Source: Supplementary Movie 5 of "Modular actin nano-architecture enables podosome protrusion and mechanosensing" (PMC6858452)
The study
The authors use super-resolution and live imaging of primary human dendritic cells (derived from blood monocytes) to study podosomes, small adhesive and protrusive structures with an actin-rich core and a surrounding ring containing adaptor proteins such as vinculin. They compare cells on stiff (about 800 kPa) and soft (about 1 kPa) PDMS, a silicone substrate.

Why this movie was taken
It is the soft-PDMS half of a pair; Movie 4 is the stiff one. The cell expresses Lifeact-GFP (actin) and vinculin-mCherry, both shown in grey. The panels are unlabelled; from their appearance, left is probably actin and right vinculin. Overlaid coloured arrows are vectors computed by twSTICS, an image-correlation method: they give the direction of local signal movement, and their size and colour give its magnitude. Some may be noise. Airyscan confocal, one frame per 15 s; printed clock 0 to 22 min. The scale bar has no printed length.

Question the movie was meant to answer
Do the actin and vinculin signals move within a podosome cluster on a soft substrate, and if so where, in which directions, and how are the movements related in space and time?

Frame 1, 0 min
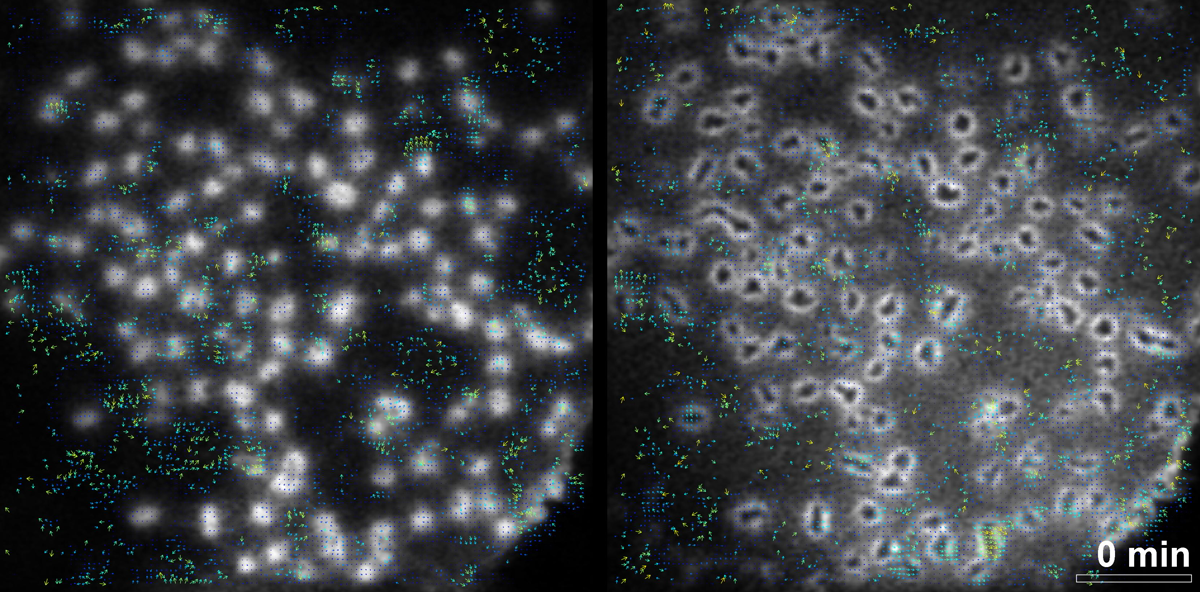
A dendritic cell is gripping soft silicone with a cluster of roughly 140 resolvable podosome cores. From other work, Arp2/3-driven polymerization in each actin core pushes against the substrate, while integrins and adaptors such as vinculin in the surrounding ring anchor the membrane. Actomyosin filaments link core to ring and neighbouring podosomes to each other, so pushing in the core is balanced by pulling at the ring. Vinculin joins adhesions partly in response to tension, and a 1 kPa substrate yields when pulled, so the experiment asks whether actin and vinculin still move together through the cluster when resistance is low.

The cluster is already assembled: Lifeact marks compact cores, and most match dark-centred vinculin rings in the other panel, so this softness does not prevent core–ring organization. Some rings are elongated or joined, probably around closely spaced or dividing cores. Cores are sparse in one patch near the cell margin, where vinculin is mostly diffuse, perhaps a cytoplasmic pool not held in rings. Both proteins also line the margin itself.

Vectors over most cores are tiny. Many larger ones lie in dim, core-poor areas and point in mixed directions, so they may be correlation noise. In this group's earlier use of the method each vector summarized about 2.5 min of signal around its frame [PMC5062568], so it dates a movement only loosely. No cluster-wide flow is evident yet.

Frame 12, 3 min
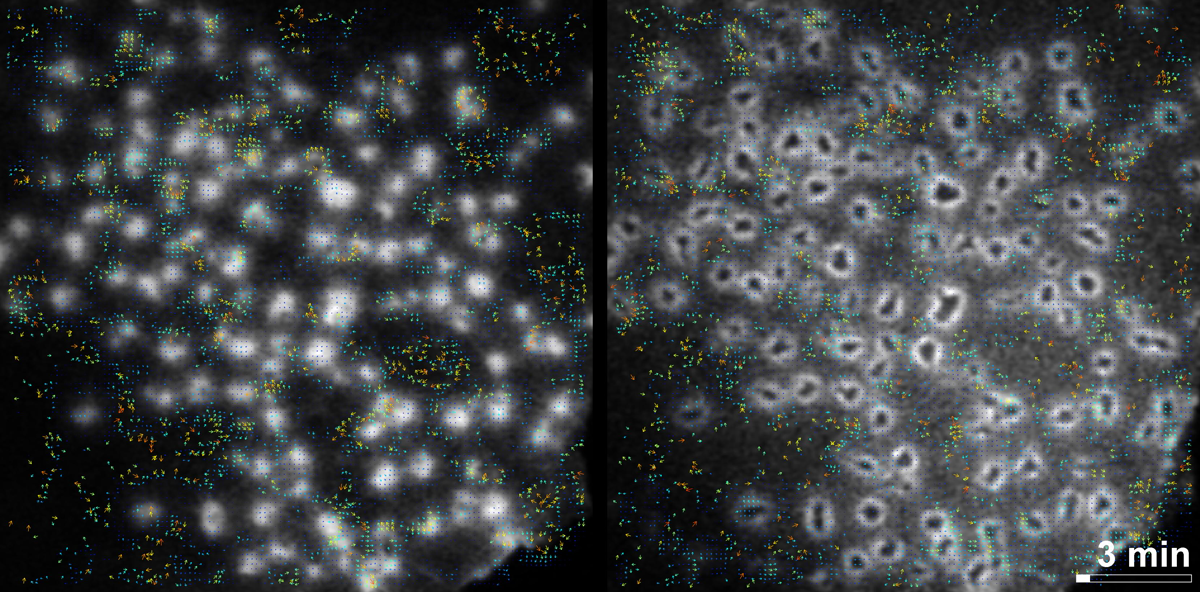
The cluster is remodelling mainly by turning podosomes over in place, while large landmark cores deeper in the cluster barely shift. Beside the core-poor patch, several dim cores brighten within about 2 min and clear vinculin rings resolve around them. Core polymerization and vinculin recruitment therefore still go together on this soft substrate, though this sampling cannot show which leads. Other cores along the patch's inner border fade, and some compound cores loosen into smaller neighbours, consistent with fission or partial disassembly.

At the nearby margin, the thick, beaded band of actin and vinculin gives way to a thin actin veil extending slightly outward. Probably the edge adhesions were released as a lamella-like protrusion formed.

Vectors grow longer in both panels. Long vinculin vectors lie mostly in dim areas away from cores and may be noise, but long actin vectors are about as dense over bright cores as between them, so part of the actin signal is real core remodelling. Where both signals move locally, actin and vinculin mostly head the same way (mean cosine about 0.65, against about 0.15 for mismatched times). The directions differ from podosome to podosome, so this is core and ring shifting or reshaping together, not a shared stream.

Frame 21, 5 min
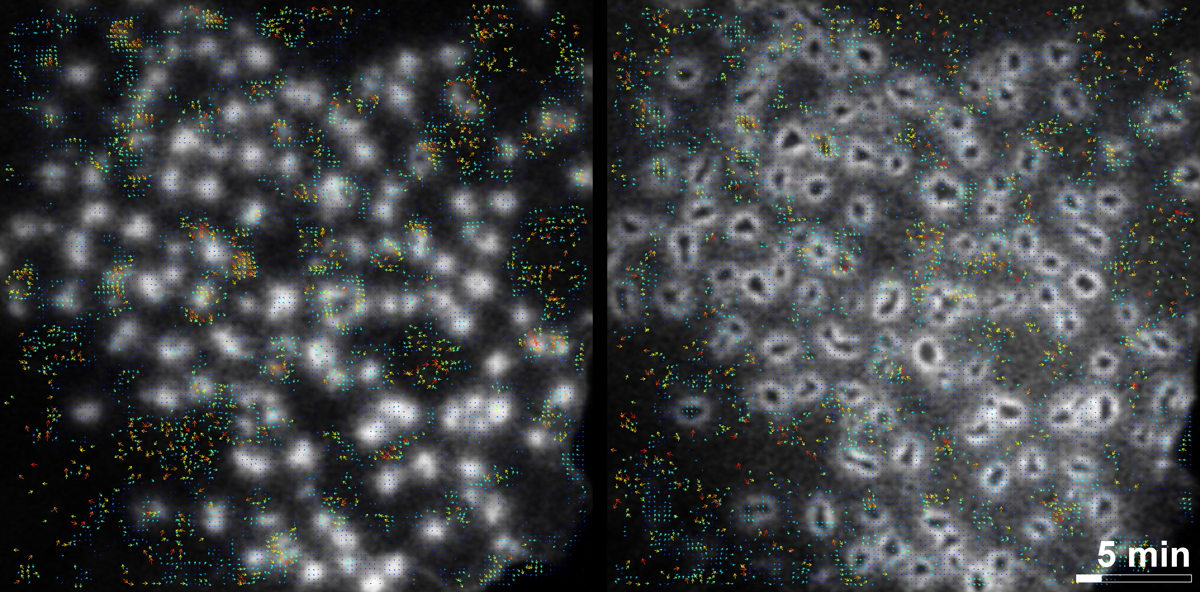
Turnover now reaches the large landmark podosomes as well. Deep in the cluster, one big compound core loses about half of its Lifeact signal over roughly a minute and leaves a dim patch of small puncta. Its vinculin ring still looks outlined while the core is dimming, then breaks into faint, smaller rings. Actin loss therefore appears to come first here, probably because waning core polymerization unloads the ring and vinculin lets go. Another large core nearby dims too but keeps its ring, which fits that order without proving it.

Meanwhile, cores just below the core-poor patch brighten and crowd into elongated groups with conjoined vinculin rings, so loss and growth occur side by side. At the nearby margin, the thin actin veil spreads farther, still without podosomes.

Long actin vectors appear where large cores are dissolving: mixed in direction over one, but forming an aligned patch over another. Vinculin there moves little, and its direction does not hold to that of actin, as expected if actin is dispersing or fading inside a ring that stays put. No cluster-wide coordinated flow is evident.

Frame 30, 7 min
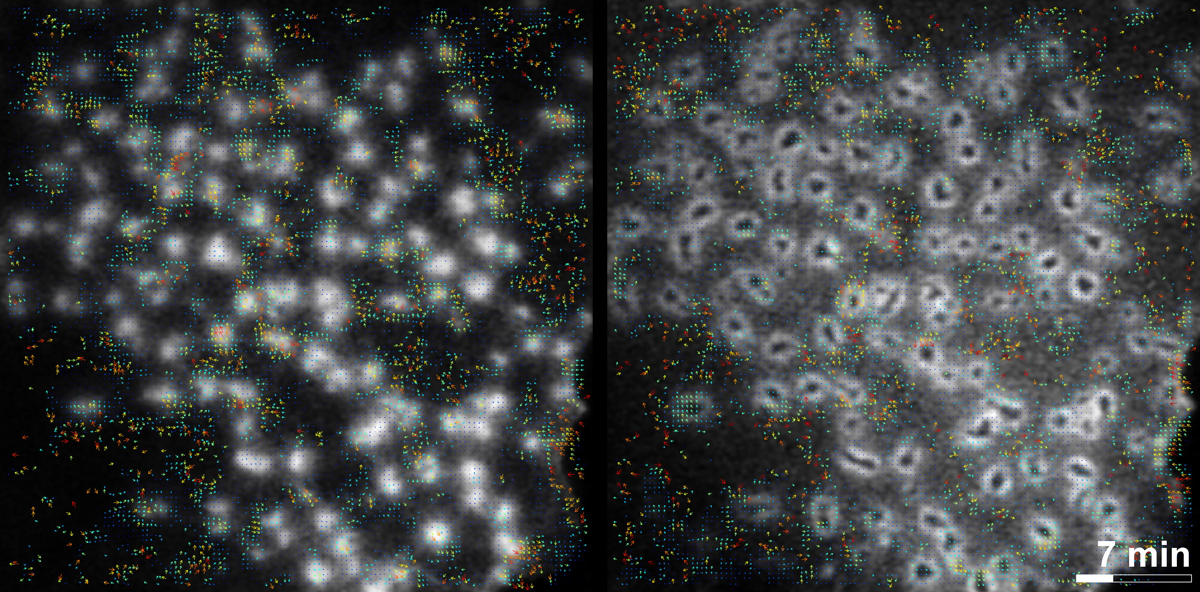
Podosomes are now re-forming where they were lost, so this cluster keeps its anchorage sites while replacing their contents. At the site of the core that dissolved, Lifeact gathers again within about a minute into a compact core, and the broken vinculin outline consolidates around it. Residual actin or adhesion components probably seed this regrowth. Farther from the core-poor patch, loose puncta likewise condense into one bright core with a clear ring.

The neighbouring large core that had only dimmed now breaks into small puncta, and its ring splits into smaller compartments. Another large core beside the patch loosens into a short chain as its broad ring shrinks, so fission or partial disassembly occurs without the podosome travelling far.

At the margin, the thin actin veil collapses back late in the interval, as if the protrusion failed to adhere, and vinculin brightens along part of the edge. Actin and vinculin both start moving inward there, toward the cluster, so edge retraction carries the two proteins in one shared direction. Inside the cluster, the pair also tends to move the same way at each podosome, but directions change from one podosome to the next, so no stream through the cluster is evident.

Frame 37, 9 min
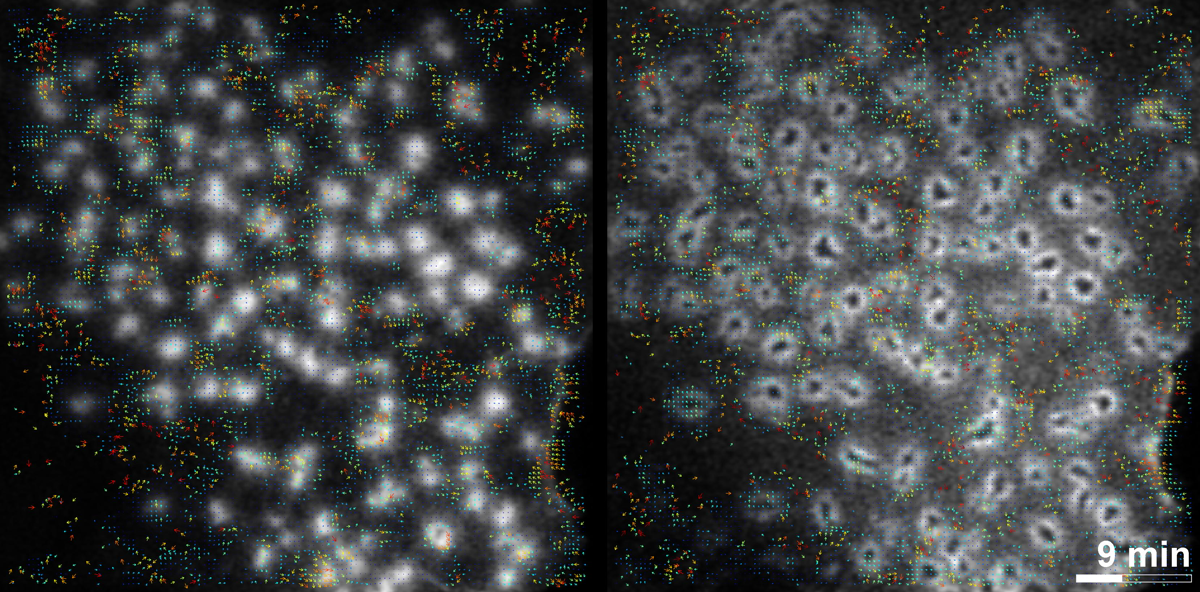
Neighbouring podosomes are running out of step. Deep in the cluster, one small core brightens steadily while its vinculin ring sharpens around a dark centre, as the compound core beside it loses about half its Lifeact along with its double ring. The neighbours may be competing for a shared actin or adaptor pool, though independent cycles would look the same. Nearby, the large core that was breaking up narrows, and its compartmented ring resolves into two adjoining rings, which strengthens the case for fission.

Away from the core-poor patch, other cores grow in place with clear rings. The patch itself stays nearly empty, its vinculin diffuse.

At the margin, the edge retracts by about half a podosome spacing into a smooth concave arc lined by actin and vinculin, probably a contractile bundle stretched between remaining attachments. Here both proteins travel inward together for most of the interval, the clearest shared movement so far.

Inside the cluster, actin vectors briefly align over a few cores. Vinculin beside those cores shifts the same way but usually less far, so core and ring move as a unit. Other vectors accompany fading, and each alignment stays confined to a podosome or a close group, with no cluster-wide flow.

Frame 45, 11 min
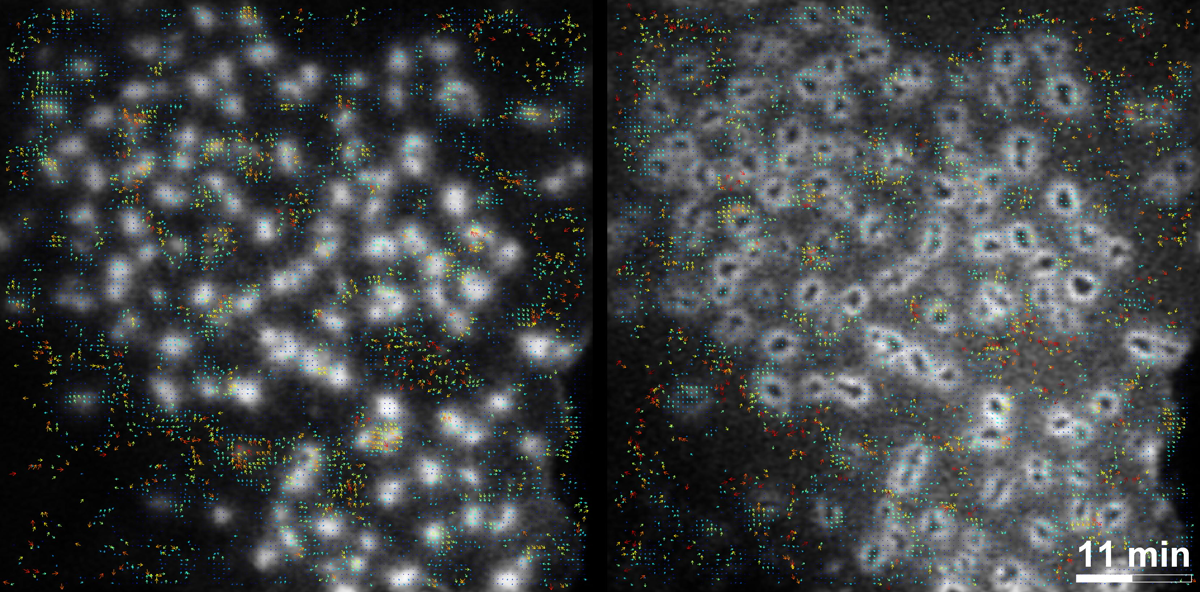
Assembly and loss now proceed together within a podosome spacing or two of each other, so each podosome seems to follow its own cycle. Deep in the cluster, new Lifeact cores brighten in gaps between older ones within about a minute, linking them into a curved chain while elongated, conjoined vinculin rings take shape around them. A nearby group condenses into a bright compound core with a compartmented ring, as the core beside it dims. One elongated podosome at the cluster's outer fringe dissolves: its core and narrow ring fade almost together and both are nearly gone by the end, so this loss neither confirms nor excludes an actin-first order.

Beside the retracted margin, two cores strengthen and their vinculin rings become clearer, perhaps because they anchor that end of the arc. The arc itself barely moves.

Over the dissolving podosome, actin vectors align in one direction, and vinculin vectors over its narrow ring align the same way at about half the length. The whole core–ring unit therefore shrinks or draws away toward one end, rather than actin moving alone. Two closely joined cores nearby also show matching actin and vinculin directions. Vectors in the core-poor patch remain disordered.

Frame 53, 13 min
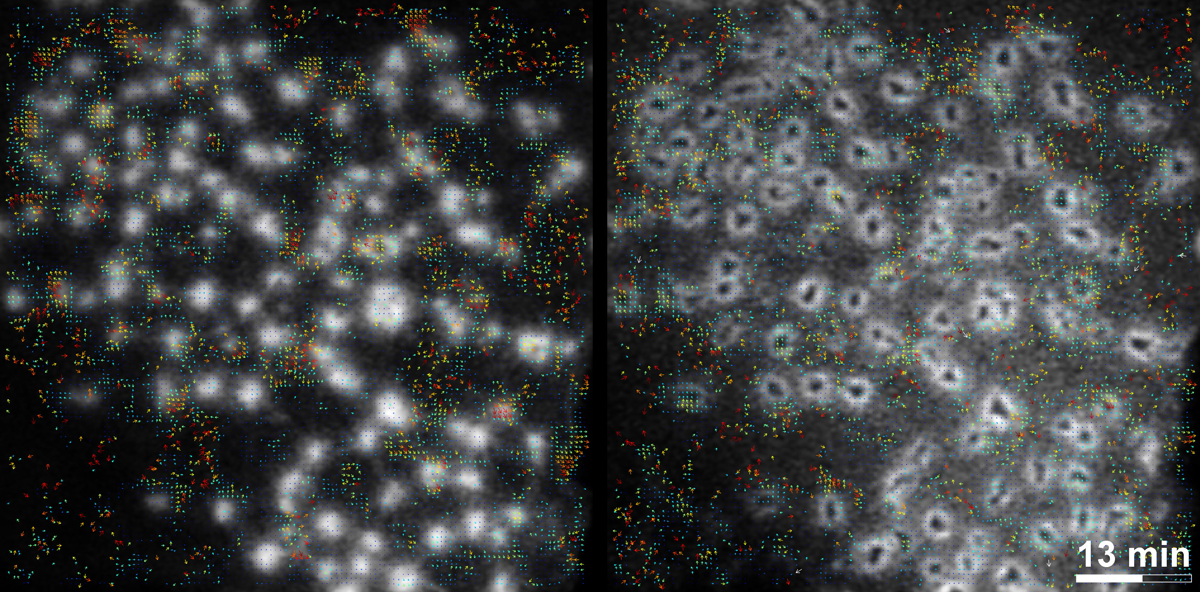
Disassembly and growth remain local, and one loss now repeats the actin-first order. Beside the core-poor patch, a large core loses much of its Lifeact by about 12 min while its vinculin ring stays crisp around a dark centre; the ring reaches half its loss some 40 s after the core. This again suggests that fading polymerization unloads the ring before vinculin leaves.

Close by, the open compound core fills into one large, round actin mass, yet its vinculin stays compartmented. Several closely packed podosomes probably share this actin mass without fully fusing. One of two stacked cores vanishes as its partner persists within a single broader ring, and an elongated group dissolves from one end.

The concave margin spreads outward again with a thin veil, so its earlier retraction was reversible; any contractile arc there was temporary. Actin vectors cluster over fading cores and chain ends. Over the dimming large core and the stacked pair, vinculin moves in nearly the same direction but much less far, so the ring follows the uneven actin loss rather than staying unrelated to it. At the dissolving chain end the two do not agree.

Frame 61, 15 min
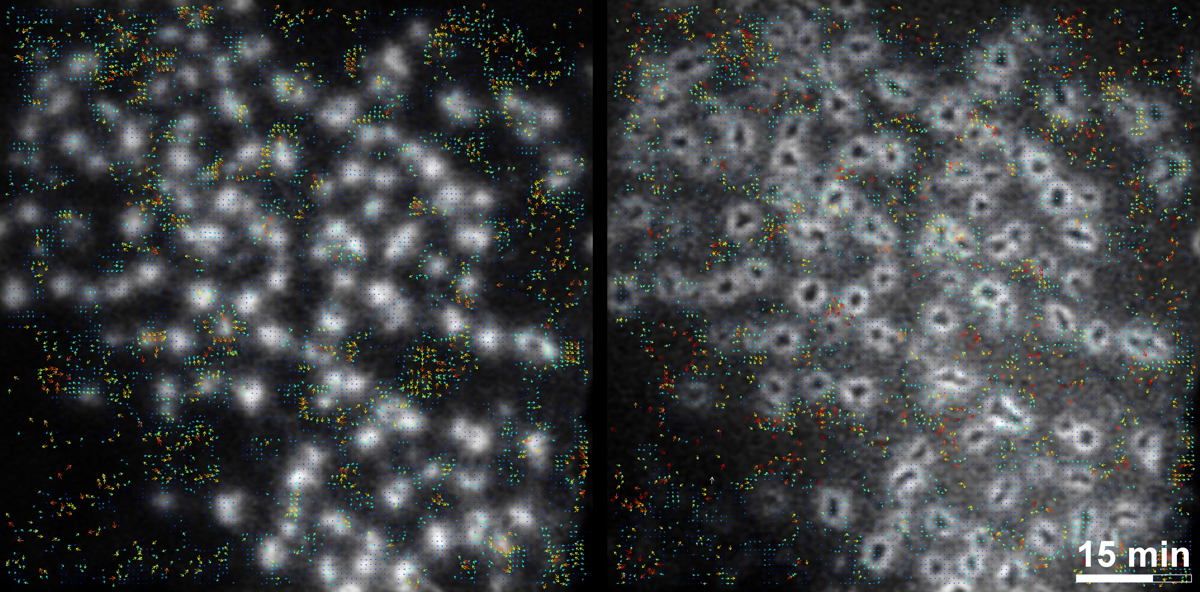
Podosomes keep growing and fading side by side, and one large vinculin ring outlasts much of its core's actin. In one adjacent pair beyond the core-poor patch, the weaker core brightens and gains a clearer ring as its large partner loses about a third of its Lifeact, yet the partner's ring keeps nearly all its vinculin. That fits the actin-first order. The middle core of a short row also dims by about a third, but there core and ring decline together, so ring persistence is not the rule.

The large round actin mass shrinks within about 2 min to a smaller, elongated core, and its compartmented vinculin resolves mostly into one dark-centred ring. Its fullness was therefore transient, and stable fusion looks unlikely. Elsewhere a small punctum grows into a broad core with an elongated ring, as the nearby diagonal chain breaks up, and diffuse actin bordering the core-poor patch condenses into a row of ringed podosomes.

Actin vectors gather around growing or fading cores. Around the shrinking mass, actin and vinculin drift slowly in the same direction, with vinculin no slower than actin. Such agreement stays local to a podosome or a close group; no sustained stream across the cluster emerges.

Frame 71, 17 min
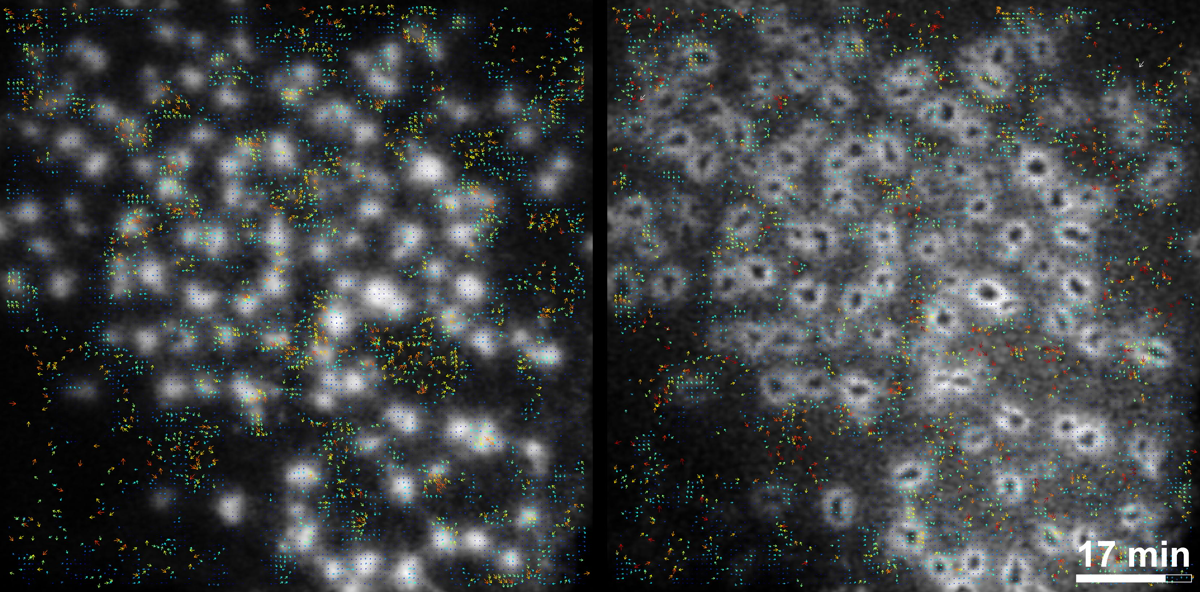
Some podosomes grow while close neighbours disassemble. Deep in the cluster, the core bordering the core-poor patch swells into one of the largest Lifeact masses, and its vinculin ring thickens and brightens, as expected if stronger polymerization loads the ring and recruits adaptor. A compound group just beyond it shrinks to a small core with one modest ring. Shared supply could link the two, but independent cycles would look the same.

On the other side of the patch, one core fades over about 1.5 min while a faint ring outline remains, again fitting actin-first loss. Its neighbour elongates into a bright doublet with two adjoining rings.

Farther down the cluster, several cores and their rings vanish, leaving a gap with diffuse vinculin bordered by surviving podosomes, so regional loss can briefly exceed replacement.

Long actin vectors fill this gap and the old patch in mixed directions. With so little structure left there, they are more like low-signal noise or the last fading of the lost podosomes than flow. Elsewhere in the cluster, actin and vinculin continue to shift the same way at most individual podosomes.

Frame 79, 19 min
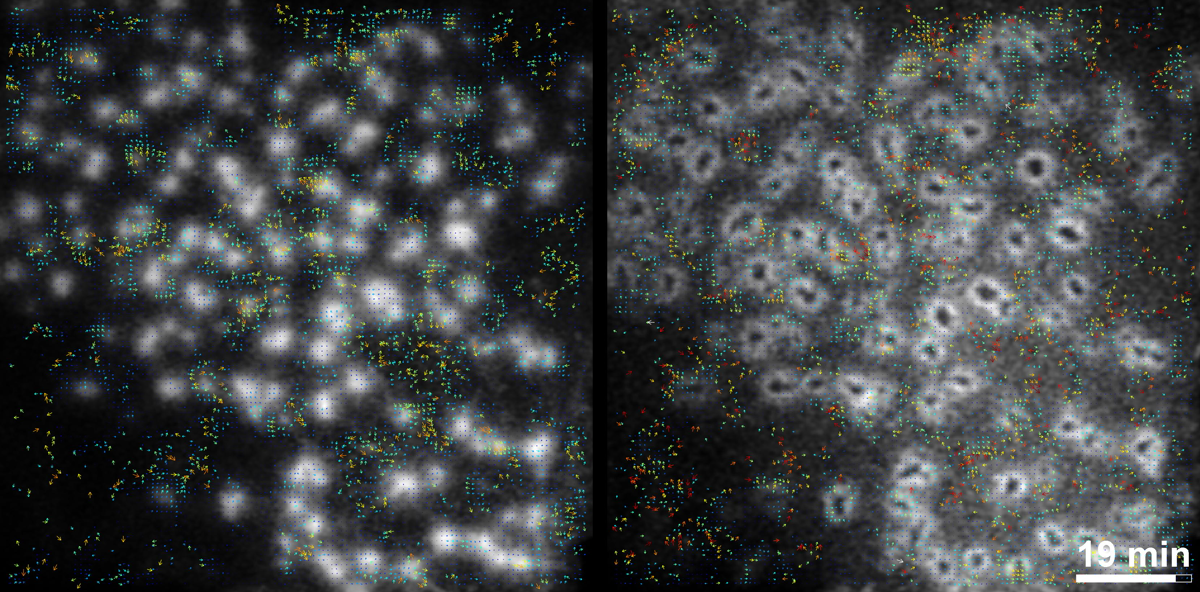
Podosomes beside the gap are being replaced one at a time, so the cluster reorganizes without moving. On the gap's near border, a dim site gains a distinct core within about a minute and ends with its own small ring, while the larger core beside it keeps its actin and its diffuse vinculin sharpens into a ring. On the opposite border, a core loses its Lifeact and ring almost together, so that loss says nothing about order. The gap itself is not refilled.

Deeper in the cluster, a short column briefly gathers into an elongated core, then scatters into small puncta. Toward the outer side, large cores shrink while a dark-centred ring is still visible around them, but ring vinculin dims over the same minutes, so these losses show no clear order. A neighbouring core brightens as its ring opens around a darker centre.

At the cluster's far end, separate cores join into a nearly continuous actin band, but vinculin there becomes partly diffuse, so probably new actin fills between cores without building complete rings.

Actin and vinculin vectors both crowd the dim outer edge, and many of the longest point in mixed directions. Beside the far-end band, however, the two signals drift slowly the same way, toward the margin, so part of this is shared local movement.

